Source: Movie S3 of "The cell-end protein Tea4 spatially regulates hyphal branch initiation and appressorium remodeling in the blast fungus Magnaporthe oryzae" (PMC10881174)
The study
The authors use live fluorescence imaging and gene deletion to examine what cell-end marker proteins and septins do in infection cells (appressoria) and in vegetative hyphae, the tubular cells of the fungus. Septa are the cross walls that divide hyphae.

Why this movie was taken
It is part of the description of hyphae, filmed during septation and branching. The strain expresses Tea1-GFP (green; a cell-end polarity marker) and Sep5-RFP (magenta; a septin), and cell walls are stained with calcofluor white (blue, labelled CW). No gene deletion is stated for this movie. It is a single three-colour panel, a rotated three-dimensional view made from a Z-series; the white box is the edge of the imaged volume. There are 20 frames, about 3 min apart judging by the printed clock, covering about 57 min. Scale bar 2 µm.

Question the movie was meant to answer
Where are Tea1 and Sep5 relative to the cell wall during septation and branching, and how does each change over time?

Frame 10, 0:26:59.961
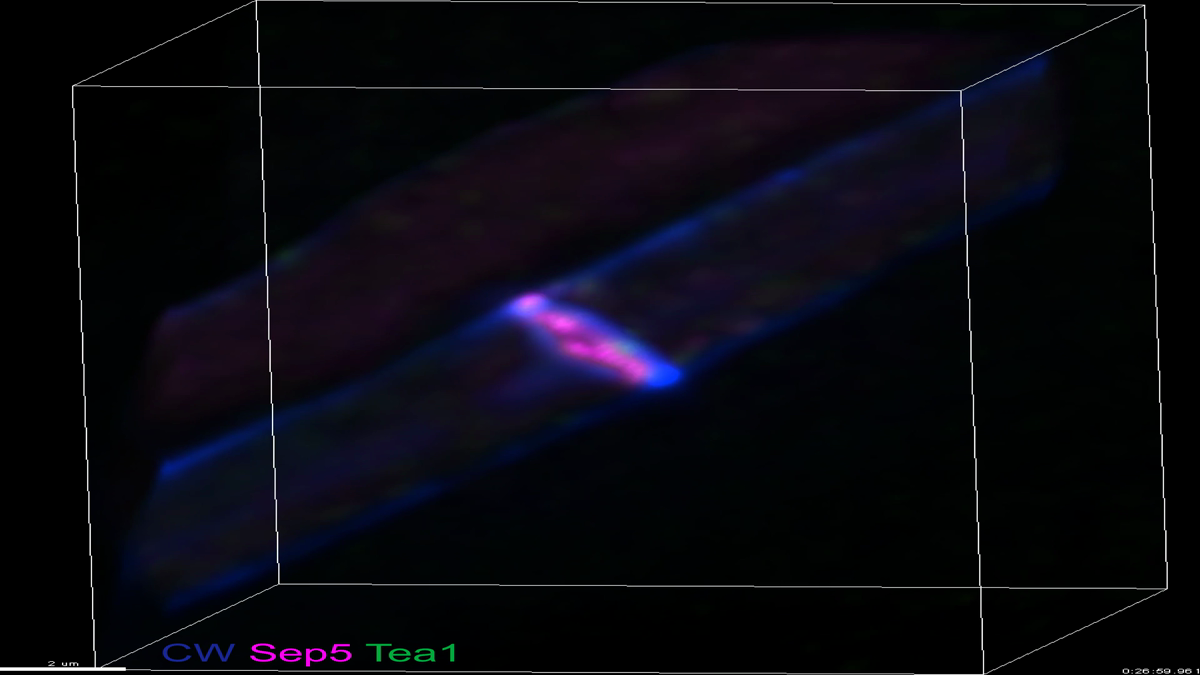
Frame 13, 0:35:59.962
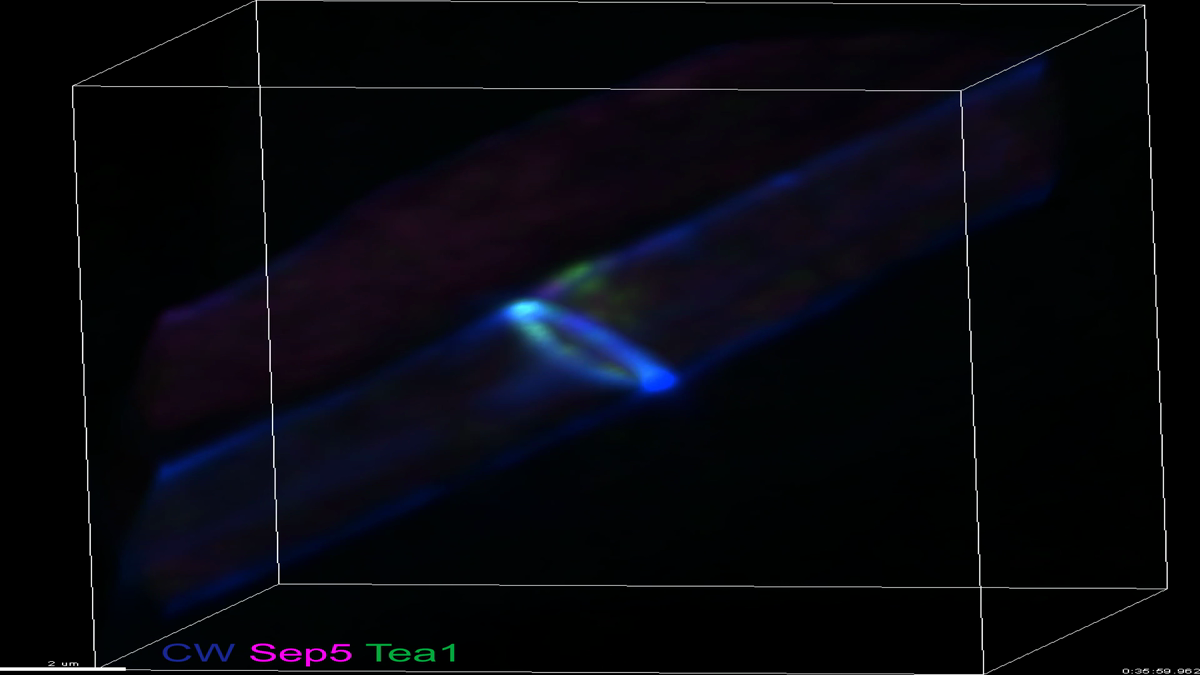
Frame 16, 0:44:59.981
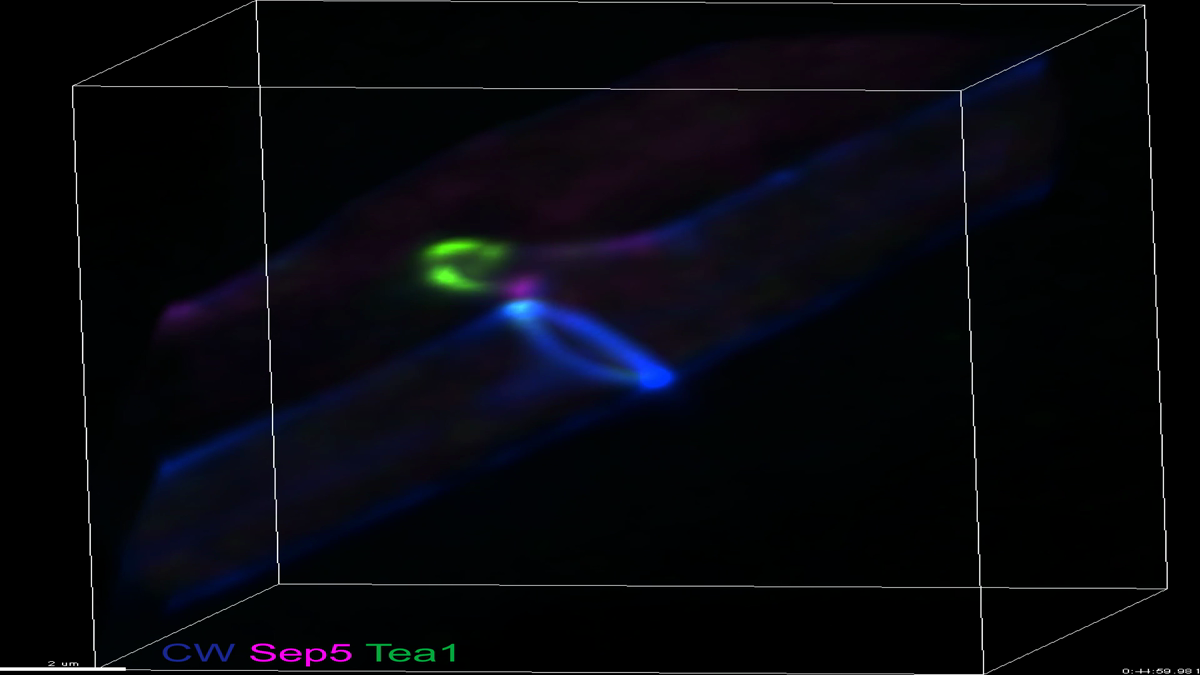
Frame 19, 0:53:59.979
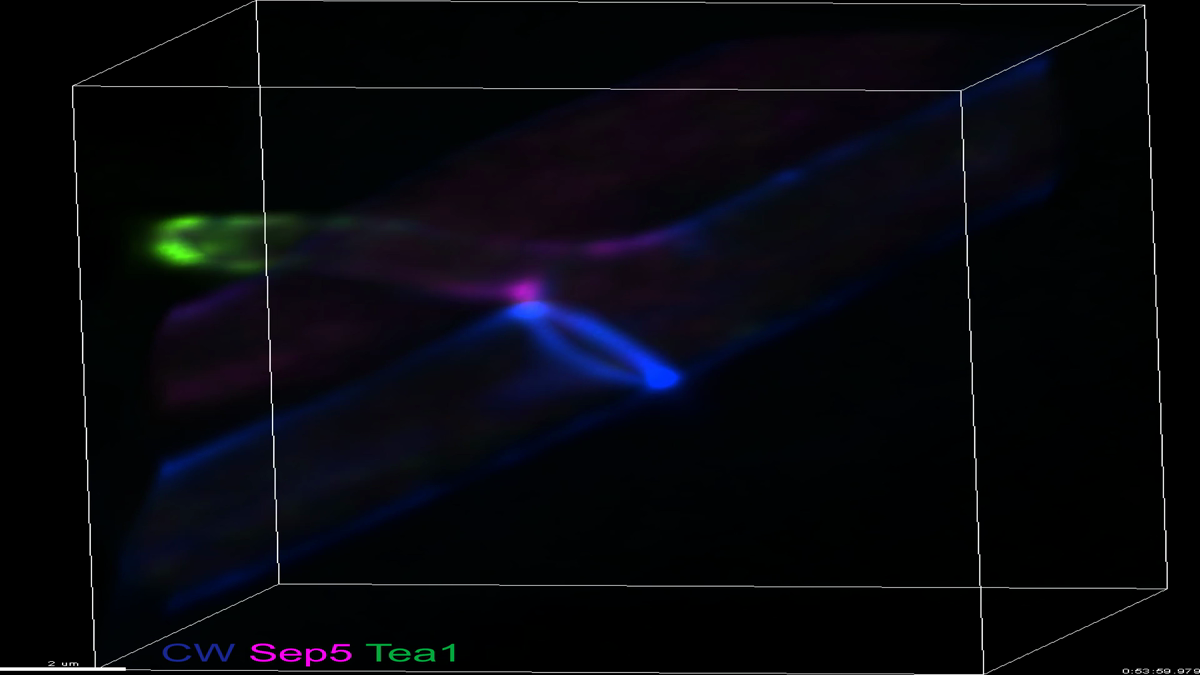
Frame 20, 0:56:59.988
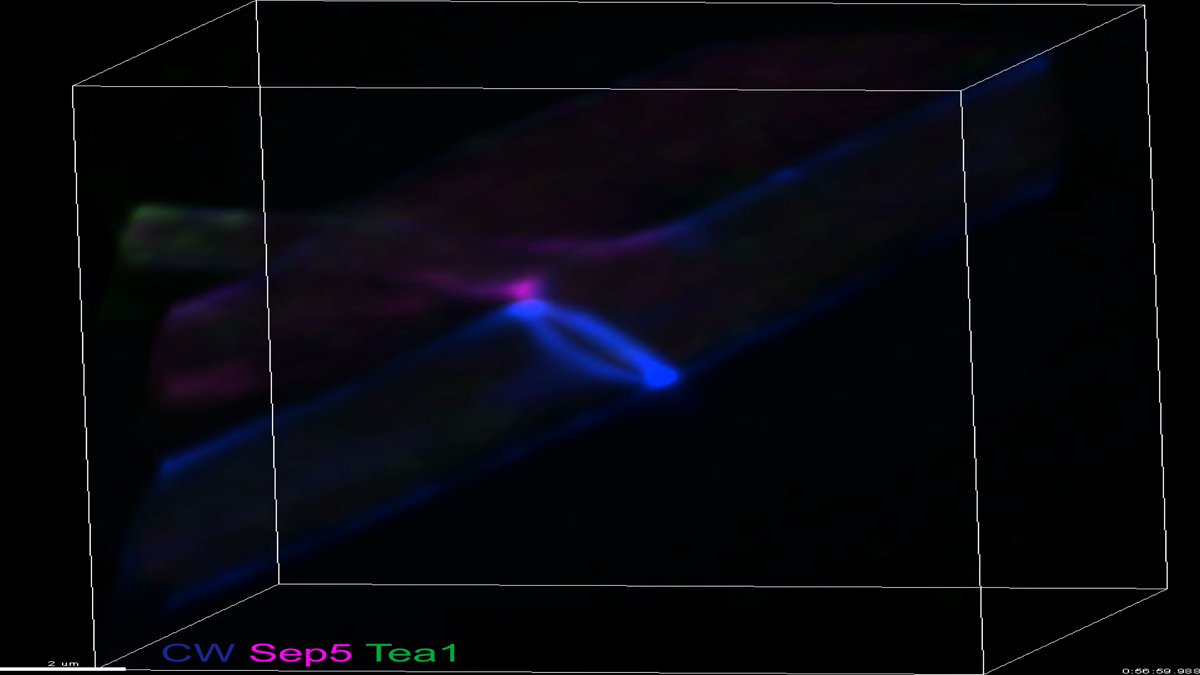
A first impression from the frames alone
Tea1 leaves the septum as the branch takes off. Seen: Tea1 on the septal rim peaks around 39 min, then fades over the next 6 to 15 min while Tea1 on the branch dome becomes much brighter. The rim nearest the future branch holds the most Tea1. Another movie with these markers reportedly keeps septal Tea1 for about two hours where no branch is seen. Inference: the septum may be a temporary store or rival polarity site that the growing tip drains. Programmed loss, separate new synthesis at the tip, or bleaching of the static septal pool are alternatives.

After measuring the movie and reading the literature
Tea1 leaves the cross wall as branch grows
In one filmed blast-fungus hypha, a cell-end marker protein at a new cross wall disappears within about ten minutes as a side branch grows out beside it and the marker gathers at the branch tip; the source paper already reports this.

Fungal hyphae often branch beside a cross wall, and cell-end markers such as Tea1 may mark where the new tip will form. The first reader noticed that Tea1 leaves a new septum as a branch grows out next to it, and suggested that the septum is a temporary store drained by the tip. No experiment here can test transfer or cause: that needs marking the septal pool.

The loss is real in the one branching septum filmed (1 of 1). The wall stain is displayed with some green and explains most of the green ring left late in the movie, so colours were unmixed. Septal Tea1 peaks at 39 min and falls from 256 to 110, 37 and 17 display units at 42, 45 and 48 min, reaching zero by 57; a control region stays at 0-3. Position and wall signal are steady. The bud is distinct at 42 min, and its Tea1 reaches 650 by 54 min.

Branching is the likely reason. Three of three septa without a visible branch in Movie S2 still hold Tea1 54-129 min after it arrives. Against this, they also dip, to 32%, 39% and 55% of their first peak, and one ends at its lowest. A partial fall is therefore ordinary; near-complete loss within nine minutes is not seen there. Bleaching is unlikely, because the same GFP brightens at the tip.

The 'drain' is only partly supported. Between 39 and 45 min the septum loses about what the branch gains (-219, +203). But the steepest loss, 39 to 42 min, comes with a gain of only 21; before that both fill together; and the branch finally holds about 2.5 times the largest septal signal. The septum cannot be the only source on these rough, partly clipped numbers.

The reader's rim bias toward the branch is visible but weak. It mostly vanishes when the pixels closest to the branch base are left out, and septa without branches are unequal too. Figure 3G keeps its last faint spot on the opposite side.

The main finding is in the source paper, which says Tea1 'was depleted from cortical rings upon branching' and may seed new polarity sites, shows it in Figure 3G, and draws it in Figure S1B; a reviewer highlighted it. In Neurospora, septal BUD-6 likewise disappears when a wounded hypha regrows from a septum. What remains is a set of numbers for one septum, so the score is low.

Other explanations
Independent release at the septum and delivery to the tip, with branching still the trigger: about 40%, overlapping the best explanation; for: non-matching 39-42 min balance and joint filling; against: matched 39-45 min balance; not separable without marking the septal pool.
Fixed-time loss after septation, regardless of branching, or an ordinary fluctuation: about 12%. For: S2 septa fall to 32-55% of peak. Against: 3 of 3 still hold Tea1 54-129 min after onset, while this septum is empty within 36 min of reaching a quarter of its peak.
Bleaching of a static pool: about 3%. Against: the same GFP brightens at the tip; S2 septa persist at the same 3-min interval, though exposure may differ.
Display, focus or geometry artefact: about 3% for the loss. Against: steady blue septum and position, frames 12-20, and robustness to bleed coefficients. For the rim bias this rival is strong.

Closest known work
PMC10881174 (source paper, opened at passages and all four figures): nearest known. Same loss, same contrast with non-branching septa, same seed-pool idea. Left as new: only numbers for this one septum.
PMC3265482 (Neurospora BUD-6, SPA-2, BNI-1; opened at passages): after wounding, BUD-6 at a completed septal pore disappears within 4 min once a new tip emerges from that septum. Same kind of event; differs in protein, in pore rather than cortical ring, and in wound regrowth rather than lateral branching (BUD-6 was not seen at incipient branch points).
PMC13679648 (Arthrobotrys Tea1; opened at passages): Tea1 at apex and at new septa, remaining at septa throughout development; no branch-linked loss in the passages read.

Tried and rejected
Raw green as the Tea1 measure: rejected, the wall stain adds green. First S2 measurement: regions included box lines and legend; redone. First branch sum included box lines; redone. Frame 20 branch dimming: volume edge, not biology. Rim bias as a predictor of the branch side: tested and not upheld. An earlier draft said the S2 septa 'recover' after their dip: corrected, two of three recover to over 80% and the third ends at its lowest, 55%. Whether Figure 3G is the same cell as Movie S3 is unsettled: geometry matches, printed times differ (bud at 48 against 42 min).

